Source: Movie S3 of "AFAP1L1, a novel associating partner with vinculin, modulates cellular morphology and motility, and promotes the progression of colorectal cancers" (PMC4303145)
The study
The authors examine AFAP1L1, a member of the actin filament-associated protein (AFAP) family, in colorectal cancer tissue, cultured cell lines and mouse xenografts, and test what raising or lowering its level does to the cells.

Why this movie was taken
It is one of four matching films of RKO human colorectal cancer cells: parental, LacZ-transduced control, AFAP1L1-transduced and a selected AFAP1L1 clone (A2). By caption and file order this is the AFAP1L1-transduced bulk population; the frames carry no label to confirm it. The parental line was chosen as AFAP1L1-negative. Cells were seeded on fibronectin-coated (10 µg/mL) plastic wells, incubated for 9 h, then imaged every 4 min for 6 h (90 frames). Single panel, greyscale transmitted light, no fluorescent marker. No clock or scale bar; pixel size is not given.

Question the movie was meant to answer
What shapes do RKO cells expressing AFAP1L1 have on a flat substrate, and how do they move over time, for comparison with the control cells?

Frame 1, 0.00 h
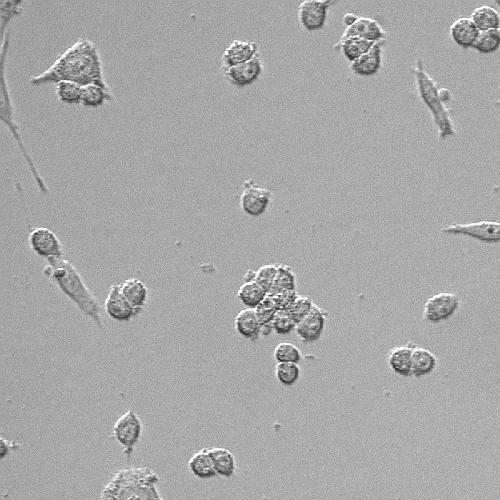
These are RKO cells, a poorly differentiated human colorectal cancer line, settling on fibronectin. Integrins in the cell membrane bind fibronectin and couple it to actin: polymerising filaments push protrusions forward, adhesions anchor them, and actomyosin pulls the body and rear along. A cell's shape therefore reports the balance between grip, protrusion and contraction. AFAP family members are adaptor proteins; AFAP1 is thought to link Src-family kinases to actin filaments, and AFAP1L1 binds the actin-binding protein cortactin (PMC3541374). Adding AFAP1L1 to a line chosen for lacking it could shift that balance.

About nine hours after seeding, the population is strikingly mixed. About 34 of some 40 cells remain compact and rounded, singly, in pairs or in a clump of about ten, suggesting that cortical tension and cell–cell contact still outweigh spreading. In the parental and LacZ films at the same age most cells are already flat, many in cohesive patches, so ordinary slow settling of RKO cells does not explain this roundness well, although each film is one field. The two small, equal cells just below the clump may be recent daughters. A minority have flattened and polarised: several are spindles with tapered ends, one has drawn out a very long, thin process, and another is broadly triangular. Uneven AFAP1L1 levels in a bulk transduced population could explain this variety, but so could differences in attachment or cell cycle; without a marker, expression cannot be read cell by cell.

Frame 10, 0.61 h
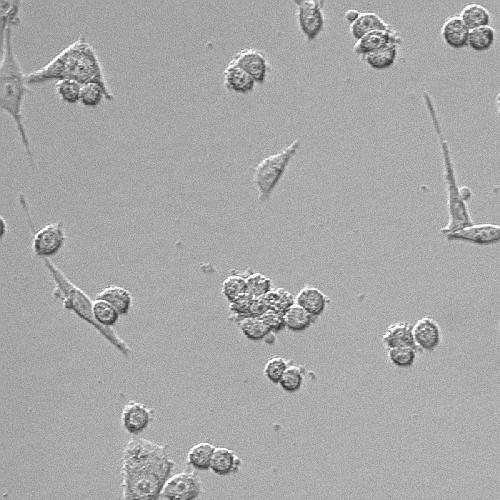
These cells switch shape within minutes, so rounded and spindle forms are at least partly interchangeable states. The lone rounded cell above the clump put out short spikes, stretched into a tailed spindle by 0.20 h, pulled back to a teardrop, then spread and elongated again. Conversely, the small tapered cell above the large flat one rounded up. Such swings are probably too fast for changing AFAP1L1 levels; they fit protrusion and adhesion competing with contraction. This weakens the earlier idea that expression differences alone explain the mixture.

The upper-right spindle migrated persistently. Its front advanced about three times as far as its rear tip and reached the neighbouring spindle, while the tail became long and thin, probably because rear adhesions released slowly.

Rounded cells move too: a single cell joined a pair, and cells on the clump's edge shifted around it while staying attached. Contacts therefore seem to hold yet allow sliding. The small pair remains round and together, leaving its origin unresolved.

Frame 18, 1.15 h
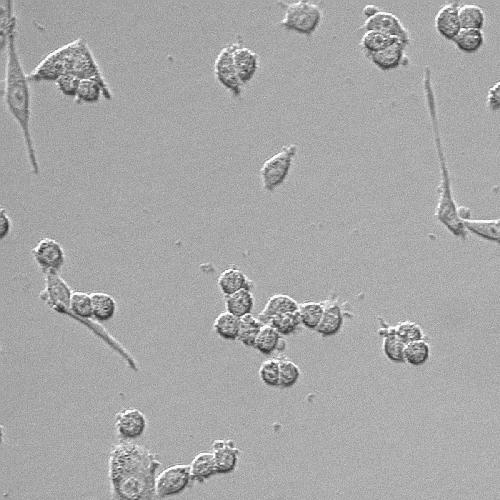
Cell-cell contacts in this population are weak enough to break and re-form, which corrects my earlier view that they hold while cells slide. A rounded cell at the clump's edge flattened, sent thin processes away from its neighbours and stood free at 0.94 h, then was back in contact by 1.08 h. The rest of the clump opened into branched chains one or two cells wide. Traction on fibronectin probably exceeded adhesion briefly, but cells also gather: the pair near the large flat cell has joined a neighbour to form a row of three.

The upper-right spindle lost its direction. Its front passed the neighbouring spindle, then withdrew while the opposite, supposedly trailing tip lengthened. That tip is therefore not just a slowly releasing tail; perhaps protrusion switched ends, or contact inhibited the front. The central cell likewise grew a second arm and retracted it by 1.08 h, so many protrusions here produce little net travel.

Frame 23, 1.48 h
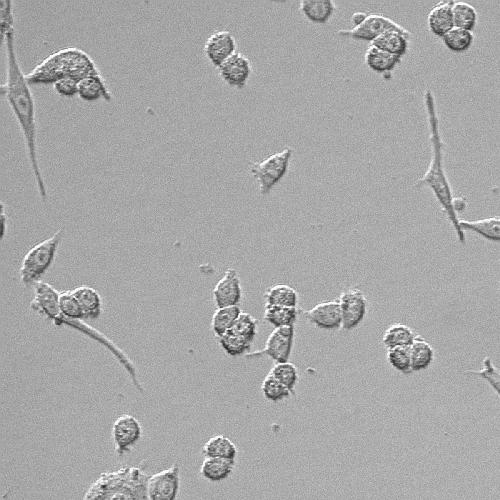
The clump is now breaking into separate groups as its cells spread and pull, which supports weak contacts rather than stable ones. By 1.28 h it has split into a foursome, a right-hand pair and a middle group. Within the next four minutes a rounded middle cell flattens into a triangle, bridging the pair above and the small pair below. By 1.48 h it has narrowed, leaving a thin process that is probably still anchored to fibronectin. The row of three also breaks: its tapered member stays beside the large flat cell while the other two remain a rounded pair. Separation is thus often into pairs, so some contacts outlast others.

Rounded cells keep polarising. The one above the long-process cell becomes a tapered spindle, while the one above the large flat cell grows a tail, then largely withdraws it.

The upper-right spindle re-extends its front by 1.21 h, then shortens its upper arm and sprouts a side protrusion, so my suggested switch of ends did not settle into a new direction.

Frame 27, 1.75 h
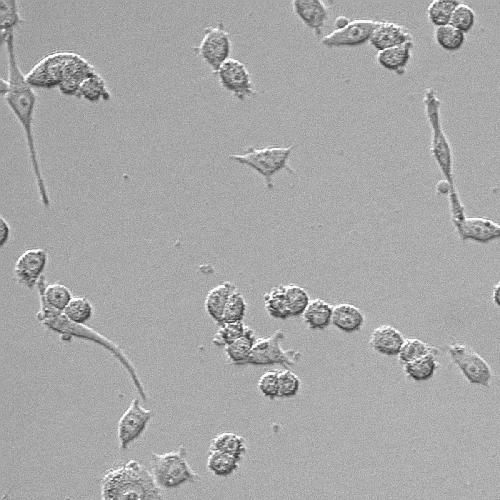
Thin processes here can prepare a change of partners: the bridging cell's process, which I took for a leftover anchor, now looks more like a leading arm. By 1.55 h it reaches the foursome and the cell has left the small pair; by 1.62 h the body has rounded up beside the foursome, free of the upper pair too. Actomyosin contraction probably drew it in. It stays round until 1.69 h, then flattens within four minutes, sending several protrusions away from its new neighbours.

The right-hand pair's tapered cell likewise probes toward the middle pair, then shortens its process and rounds up against it, making a row of four. Contraction can therefore gather cells as well as separate them.

The upper-right spindle withdraws its side protrusion, and its nucleus-bearing body moves up its long arm, away from the neighbour it still touches. This favours contact-induced repolarisation, although the upper tip widens without advancing much.

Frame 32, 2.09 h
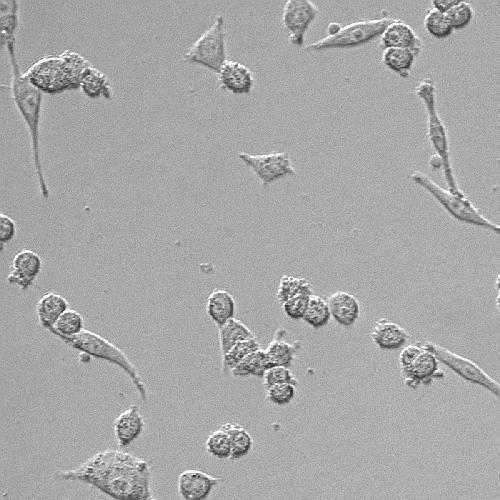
These cells test new partners reversibly, which extends the picture of weak, re-forming contacts. The end cell of the right-hand row leaves by 1.89 h and flattens toward a rounded cell that has itself left its trio. They lie together at 1.96 h, separate by 2.02 h, and the first is back against its row by 2.09 h. In the foursome, one of the upper cells stretches, slides onto the lower cells and flattens there. The small pair turns and meets the bridging cell again, so that cell's departure was not final.

The long-process cell moves its body down the process while the far tip stays almost fixed, as if actomyosin pulls it toward an anchored adhesion.

At the upper-right contact, the neighbour grows a long arm past the spindle's lower end, while the spindle's body moves on and its lower end follows. Contact may redirect the spindle, but it does not stop the neighbour, so simple mutual inhibition looks less likely.

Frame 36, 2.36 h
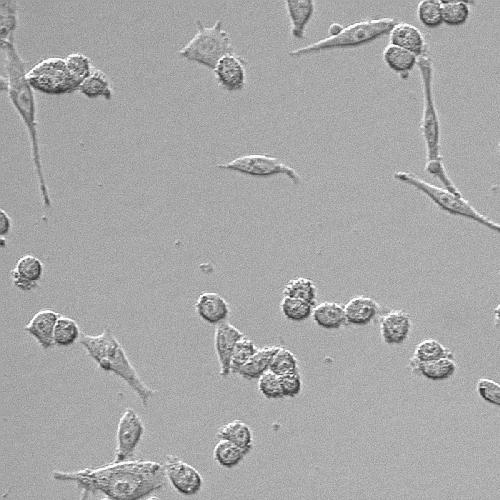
Front advance and rear release are uncoupled in these cells. The upper-right spindle's upper end, which had widened without much advance, narrows by 2.22 h and extends to the rounded pair by 2.36 h. Its lower end stays on the neighbour, so the cell now spans both contacts. This supports a lasting change of direction, but the rear has yet to let go.

The spindle beside the right-hand pair shows the opposite step: it still touches them at 2.29 h, then loses its long arm and shortens into a blunt cell within four minutes. That speed suggests sudden adhesion release and actomyosin recoil.

The central cell withdraws its corners and becomes a two-ended spindle, probably concentrating protrusion along one axis.

In the row of four, the end cell flattens at 2.29 h, then rounds up, leaving thin processes near the lone cell while the row loosens behind it. The small pair turns and packs against its neighbours without separating, again showing that some contacts outlast others.

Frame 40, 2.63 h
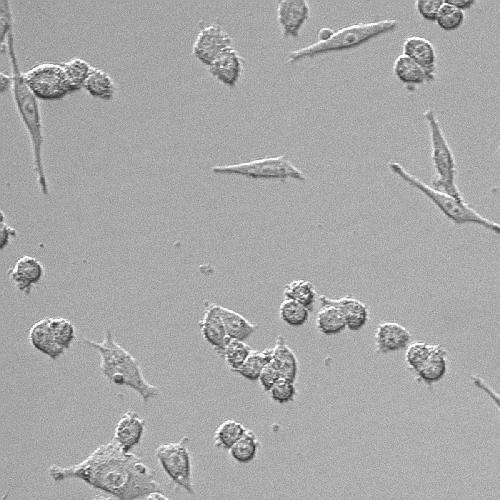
Protrusion does not commit these cells to a direction, because an advanced end can lose its grip before the rear does. The upper-right spindle still spans both contacts at 2.49 h. Four minutes later its upper arm has left the rounded pair and shortened sharply, and its nucleus-bearing body lies nearer the neighbour. Failed adhesion and actomyosin recoil probably pulled it back, which corrects my claim of a lasting change of direction.

Cell–cell contact can also broaden quickly. The rounded cell above the small-pair group leans toward the tapered cell at 2.43 h; the tapered cell then withdraws its lower tail and shifts upward. By 2.56 h both are flattened along a straight shared border, suggesting that adhesion and spreading locally outweigh cortical tension. The film cannot show which adhesion molecules are involved.

In the row, the end cell briefly reaches the lone cell, then rounds back and packs against its partner, sending a process toward the middle pair. The lone cell instead moves up to the right-hand pair, another reversible partner test.

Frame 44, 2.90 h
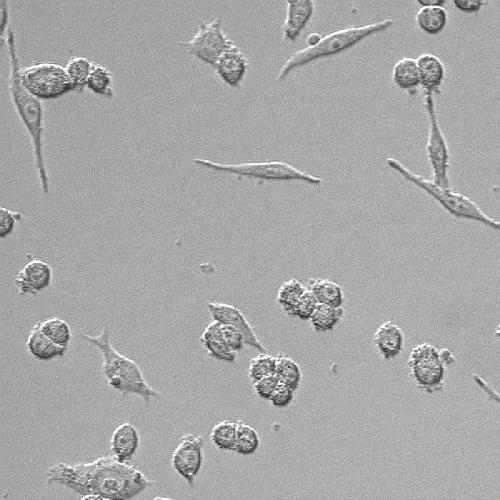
Gathering and separation now run side by side, and the compaction depends on cells pulling into new arrangements. The end cell of the right-hand pair in the row sends its process to the middle pair, and its body follows by 2.70 h. By 2.83 h the four form a tight cluster, probably because actomyosin shortened the process after it gripped its target. The small-pair chain meanwhile condenses into a compact group below and leaves three cells above. The broad border formed there is soon remodelled: one of those three narrows into a tapered spindle with a long tail by 2.90 h, while the other two pack beneath it.

The upper-right spindle steadily regrows its upper arm and touches the rounded pair again by 2.83 h, so its earlier recoil was not a lasting retreat. Its rear still holds the neighbour.

The central cell lengthens at both ends, briefly raising a side protrusion at 2.83 h, with little net travel. The large flat cell broadens its narrow arm into a ruffled fan, a likely switch to lamellar protrusion.

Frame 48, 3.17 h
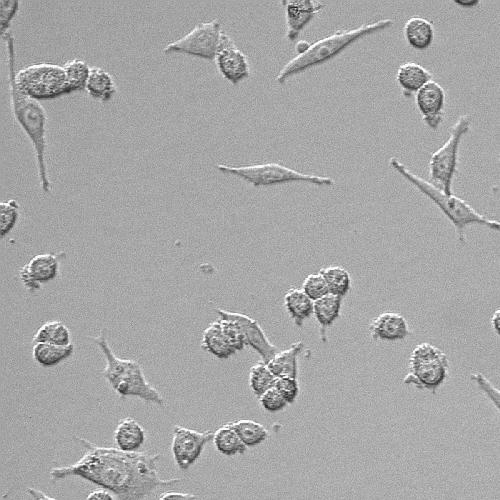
Tension repeatedly resets polarity in these cells. The upper-right spindle still reaches the rounded pair at 2.97 h, but within four minutes has recoiled to a blunt body against its neighbour. It then puts out several corners, and by 3.17 h one has become a new arm that misses the pair. This second recoil suggests weak front adhesions failing while the neighbour contact holds. The pair's nearer cell stays tapered after the release, so it is probably protruding itself rather than only being pulled.

The groups that condensed apart are rejoining: the tailed spindle's tail meets the compact group by 2.97 h, and the cell it touches flattens, then sends a process away from the contact. The cluster of four loosens, while the lower tapered cell flattens and probes toward the rounded pair.

The central cell shortens its rear and advances its front, a modest net step. The large flat cell's fan narrows again while its opposite side spreads, so its lamellar switch was temporary.

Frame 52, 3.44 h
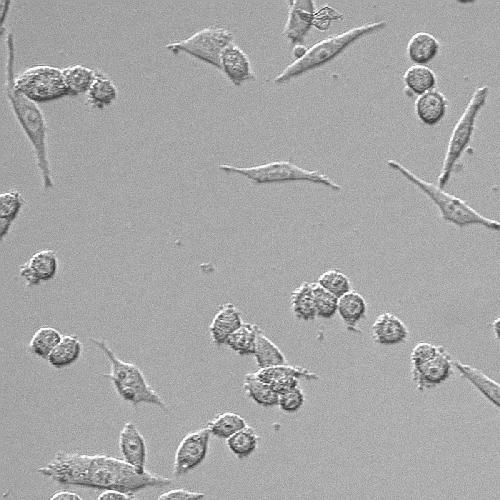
Traction now wins over neighbour contact in the upper-right spindle. Its new arm advances past the rounded pair and holds, and its nucleus-bearing body follows, drawing the broad contact with the neighbour into a thin rear tip by 3.44 h. So the front is not always the weaker grip, as its two recoils suggested. The pair's nearer cell withdraws its taper without the spindle touching it, which supports self-driven protrusion, and the lone cell above moves down to make a row of three.

Rounded cells also exchange places without dispersing. The cluster of four turns clockwise: its probing cell retracts and packs inward while the right-hand cell swings down and out. Near the large flat cell, one member of the pair extends over its partner toward the tapered cell, and a bent row of three re-forms.

The tailed spindle loses its upper tail by 3.24 h but still bridges its two groups. The large flat cell withdraws its narrow arm and regrows a ruffled lamella there by 3.37 h, so this switch is repeatable.

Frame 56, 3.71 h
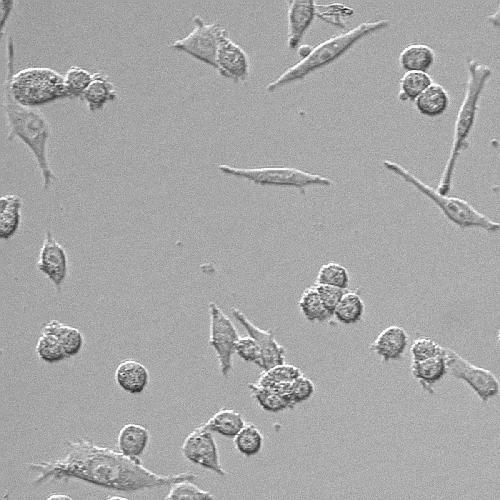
A spread cell can abandon its grip on fibronectin almost at once. The former long-process cell, which had flattened after its rounded pair pulled away at about 2.4 h, first narrows, still held at both tips until 3.57 h. Four minutes later it has lost both ends, and by 3.71 h it is a smooth sphere. Contractile detachment could do this, but so could mitotic rounding, when adhesions shrink and cortical tension rises. Division within about an hour would favour mitosis; respreading would favour contraction.

Other rounded cells do the opposite. The lone cell above that pair becomes two-tipped, and the upper cell of the central group stretches into a spindle while its neighbour, the bridging spindle, sends a parallel process upward. The top cell of the compact group, which the spindle touches, withdraws its side process and packs in.

The upper-right spindle keeps advancing: its front widens into a forked end and its nucleus-bearing body follows, but its thinning rear stays on the neighbour. Traction therefore outpaces rear release without yet breaking contact. The tapered cell separates from its pair by 3.51 h, then rejoins through a thin bridge by 3.64 h.

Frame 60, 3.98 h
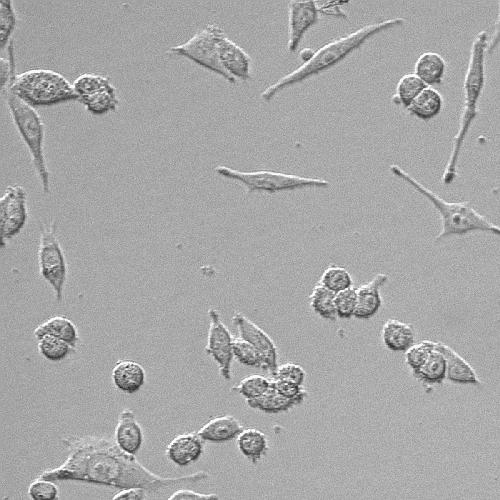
The upper-right spindle completes its escape: its rear separates from the neighbour by about 3.84 h and the gap then widens. The cell does not snap short. It lengthens as its forked front narrows and advances, while the rear tip creeps only a little way. That tip therefore probably still grips fibronectin, so breaking cell–cell contact and releasing the rear are separate steps. The neighbour keeps its long arm but spreads a new side corner near its nucleus.

Elsewhere, contraction and protrusion still alternate. In the row of three, the tapered cell loses its tail and rounds up by 3.98 h, while the middle cell becomes a spindle still bridged to it. The flattened cell beside the right-hand pair withdraws its far end and packs against them. The compact group opens around a cleft as its lower cell spreads, and one cell of the cluster of four extends an arm outward after 3.91 h.

The newly rounded sphere has neither divided nor respread, so mitosis remains unresolved.

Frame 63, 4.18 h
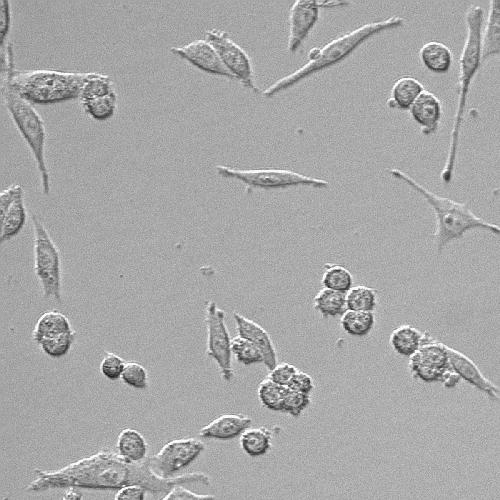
The sphere was a mitotic cell: it divides into two similar daughters by 4.04 h, about 24 minutes after it let go of its flattened shape. This settles the earlier question in favour of mitotic rounding, although other cells that rounded and soon respread were not dividing. An actomyosin ring probably drove the cleavage, which took under four minutes. The daughters move slightly apart, with irregular material between them at 4.11 h that may be a midbody bridge and blebs, then close up again. One is already tapering by 4.18 h, so respreading starts quickly.

The upper-right spindle's front and nucleus-bearing body advance while its rear tip hardly moves, supporting a rear still gripping fibronectin.

Around them, cells regroup. The compact group closes its cleft as its spread lower cell rounds up. In the cluster of four, the armed cell retracts by 4.04 h and swings beneath its neighbour. One cell leaves the row of three, flattens and reaches the large flat cell, which is withdrawing its upper lamella.

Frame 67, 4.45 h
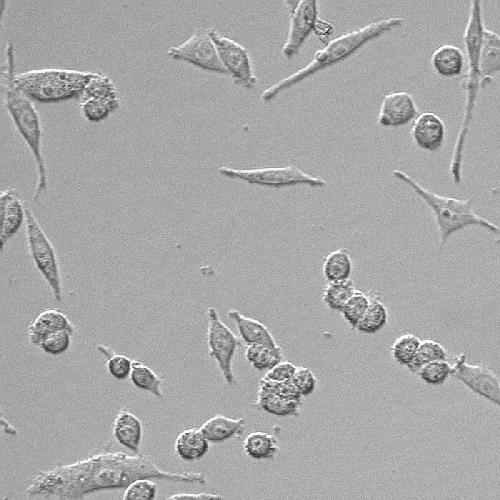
The two daughters polarise in opposite directions, so respreading after mitosis quickly rebuilds separate fronts. The right-hand daughter is pointed by 4.31 h and spindle-shaped by 4.45 h, while its sister stays round but sends out a thin process from the opposite side. They remain in contact, perhaps still through a midbody bridge.

Directed protrusion also reshapes the groups without breaking them. In the cluster of four, the top cell points outward at 4.31 h and shifts that way, and the lowest cell swings to the side, opening the cluster into a chain. The tailed spindle's rounded partner slides over its lower end and now sits between it and the compact group. The cell that had reached the large flat cell lets go by 4.25 h and rounds up beside its old neighbour.

Near the right-hand flattened cell, which is pulling away, the rounded pair passes through a ragged, overlapping stage and separates again into its two members. With the formerly lone cell now packed against them, the group still holds four cells, so regrouping explains this without a division.

The upper-right spindle advances, its long rear shifting sideways without snapping short.

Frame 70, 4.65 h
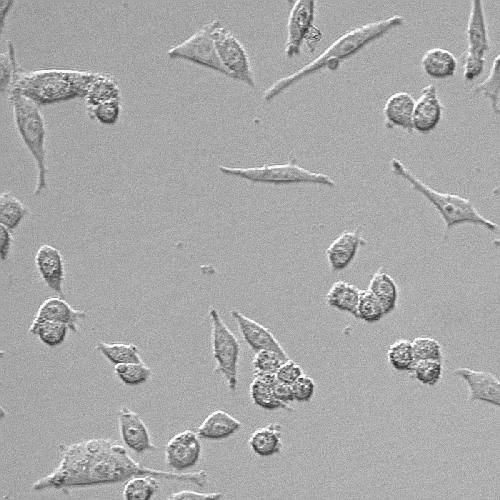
The upper-right spindle finally releases its rear. The tip creeps toward the body until 4.58 h, then within four minutes the whole tail is gone and the cell ends in a blunt, rounded rear. Stored actomyosin tension probably recoiled it once the last fibronectin adhesions failed. This fits the two-step escape: neighbour contact broke around 3.84 h, but the rear held for about 45 minutes more. The tapered cell near the left edge does likewise, its lower tip reaching the pair below before its upper end lets go and it shortens by 4.65 h.

The daughters stay together but swap shapes: the rounder one flattens along its process while the spindle-shaped one rounds up. The polarity I called rebuilt was therefore provisional.

In the row of four, the top cell breaks away by 4.58 h. The opposite end cell sends a process upward and its body follows within four minutes. The right-hand flattened cell also separates, leaving its three former neighbours packed together.

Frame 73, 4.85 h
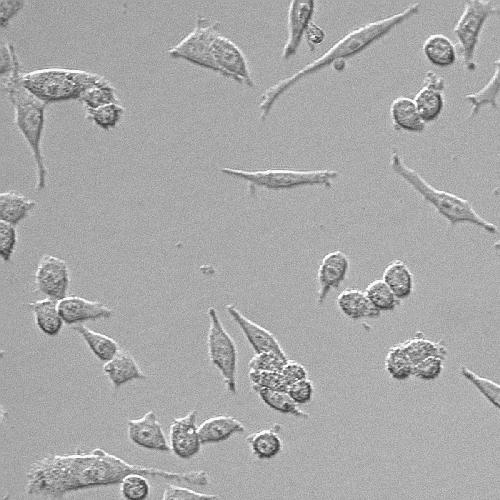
The two daughters have both respread, 45 to 50 minutes after dividing, still in contact. The upper one lengthens its process steadily toward the left-hand pair, and its body follows and narrows, while the lower one flattens into a cornered shape by 4.79 h. Fibronectin adhesion and protrusion have probably replaced the high cortical tension of mitosis. The pair itself opens as its upper cell slides aside and elongates, and the tapered cell above broadens and presses onto them. Five cells thus form a loose chain, at most barely touching where the upper daughter's tip meets it.

The large flat cell again exchanges its narrow arm for a wide ruffled fan, while its opposite arm persists, so lamellar protrusion can be local.

The upper-right spindle brings its blunt rear forward by 4.72 h, then broadens and draws a narrow rear tip, so the recoil left it able to respread. Its former neighbour withdraws most of its side corner and pushes its upper arm on while its lower tip stays in place, so it straightens into a two-ended spindle.

The cell that left the row of four turns back, sending a process downward beside its former partners.

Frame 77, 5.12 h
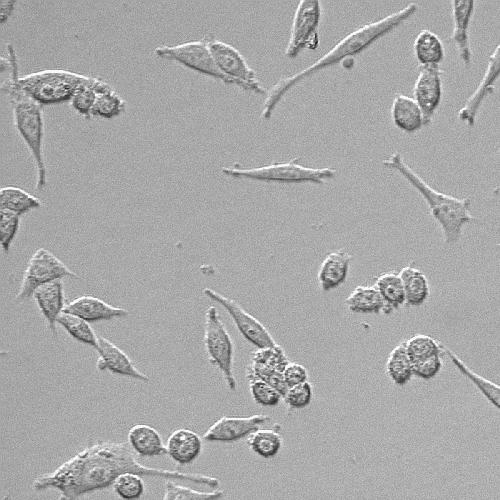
The two daughters now align end to end while remaining joined by a narrow contact, so separation of the sisters is not needed to rebuild elongated shapes. The upper daughter's tip reaches the neighbouring pair by about 5.0 h, while the lower one loses its extra corner and draws a long tip away from its sister by 5.12 h. Protrusion probably becomes concentrated at its free end, though a rounded bleb persists on its side.

In the row beside the large flat cell, the left member lets go by 4.92 h, rounds up, then touches again through a short process. The middle cell becomes a smooth sphere by 5.06 h, which could be mitotic rounding or simple contraction, while the right member stretches away toward the lone round cell. The large flat cell withdraws its fan to a narrow tip but keeps its opposite arm, again showing local control of its edges.

The long-armed spindle at right swaps its tapered end for a broad, cornered one while its far arm holds. The rounded pair above it regains a third cell.

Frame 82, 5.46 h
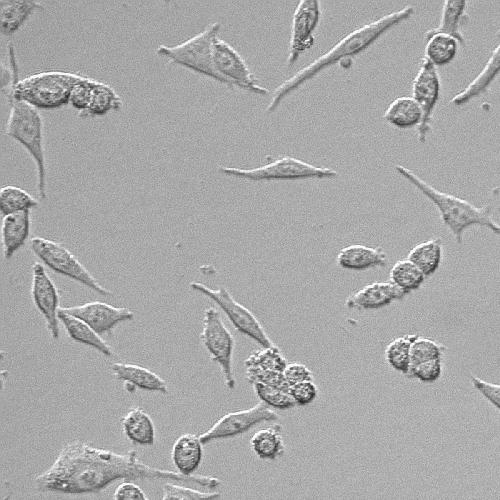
The two sisters finally part, about 1.2 h after dividing. The lower one loses its joining process between 5.19 and 5.26 h, shortens into a blunt, blebbing cell, then re-elongates alone. Any remaining midbody bridge could have broken, or their adhesion could simply have failed. The cell at the opposite end of the chain also narrows from a broad triangle into a spindle and clears its neighbour, so polarising traction opens the group from both ends.

Near the large flat cell, the smooth sphere becomes a teardrop by 5.26 h, then an oval without dividing. Reversible contraction now looks likelier than mitosis. Its left partner leaves, while the tapered cell keeps its rear contact and extends its front to the compact group.

The cell that left the right-hand row of four turns its protrusion back toward the row, appears to touch it at 5.39 h, then withdraws. The right-hand long-armed spindle instead lengthens one corner of its broad end as its far tip retreats, shifting its polarity.

The upper-right spindle, which had travelled past the rounded cells, shifts its lower end back onto the sphere at the top of their chain by 5.46 h, so its escape was not a one-way migration.

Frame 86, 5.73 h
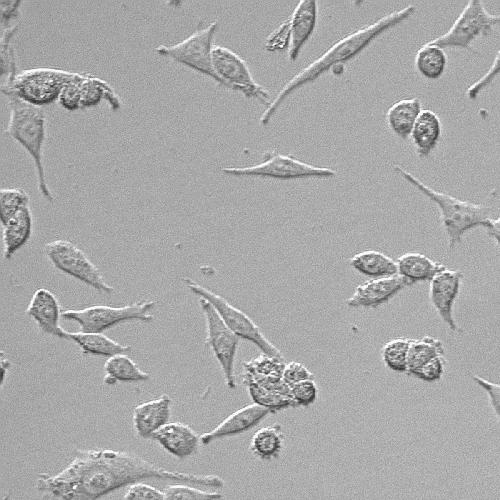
Contraction is not a final state here: the smooth sphere near the large flat cell respreads by 5.60 h without dividing, which supports reversible contraction over mitosis. Its former left partner flattens and sends a process toward it, and the two rejoin by 5.66 h. By 5.73 h the oval barely touches, or has just left, the tapered cell on its other side.

In the upper-right chain, an elongated cell releases the sphere by 5.60 h. Its upper end then retracts while its body moves down its lower process, and it is a compact oval by 5.73 h, still beside its partner. Actomyosin probably shortened it toward its remaining grip. The upper-right spindle, now above the sphere, instead spreads broadly and keeps that contact, so a migrating spindle can turn back into a flat, many-cornered cell.

The cell that had left the right-hand row rejoins it by about 5.60 h and stays, while the row's far cell grows a tail away from it. The lower sister rounds, briefly flattens and ends close beneath the upper one, so their separation may be reversible.

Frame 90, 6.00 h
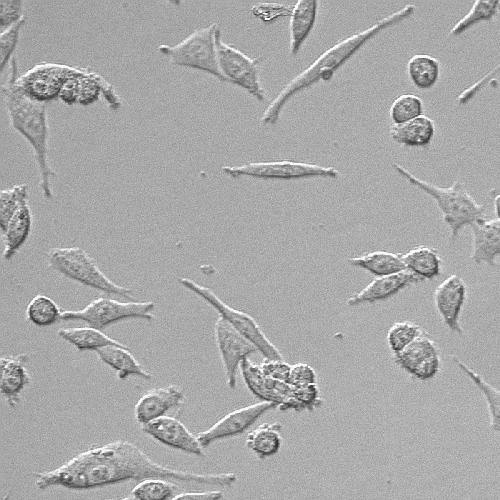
The sisters' separation proves reversible: the lower one elongates, still carrying its bleb, and meets the upper one's end by 5.87 h. Ordinary cell–cell adhesion can therefore rejoin them; their contact need not be a leftover midbody.

Contraction frees the upper sister's other end. The left-hand cell shortens from a teardrop, releases her by 5.93 h and is a smooth sphere by 6.00 h, still touching the two-armed cell. Mitotic rounding is possible, but so is another reversible contraction.

Elsewhere, pulling breaks contacts. The upper-right spindle, spread above the sphere, narrows into a tapered shape and leaves it by 6.00 h, while the right-hand row loses its tailed end cell. Near the large flat cell, the oval lengthens back to the tapered cell and its partner opens a ruffled lamella.

Compact cells made up about five-sixths of the opening population and are now under half; the area covered by cells has grown by about 60 percent, partly through cells entering the field. Parental and LacZ cells are already mostly flat when their films begin, so this shift moves toward the control shape. It looks more like slow, unstable spreading than elongation gained from AFAP1L1, though one field per population cannot settle that.

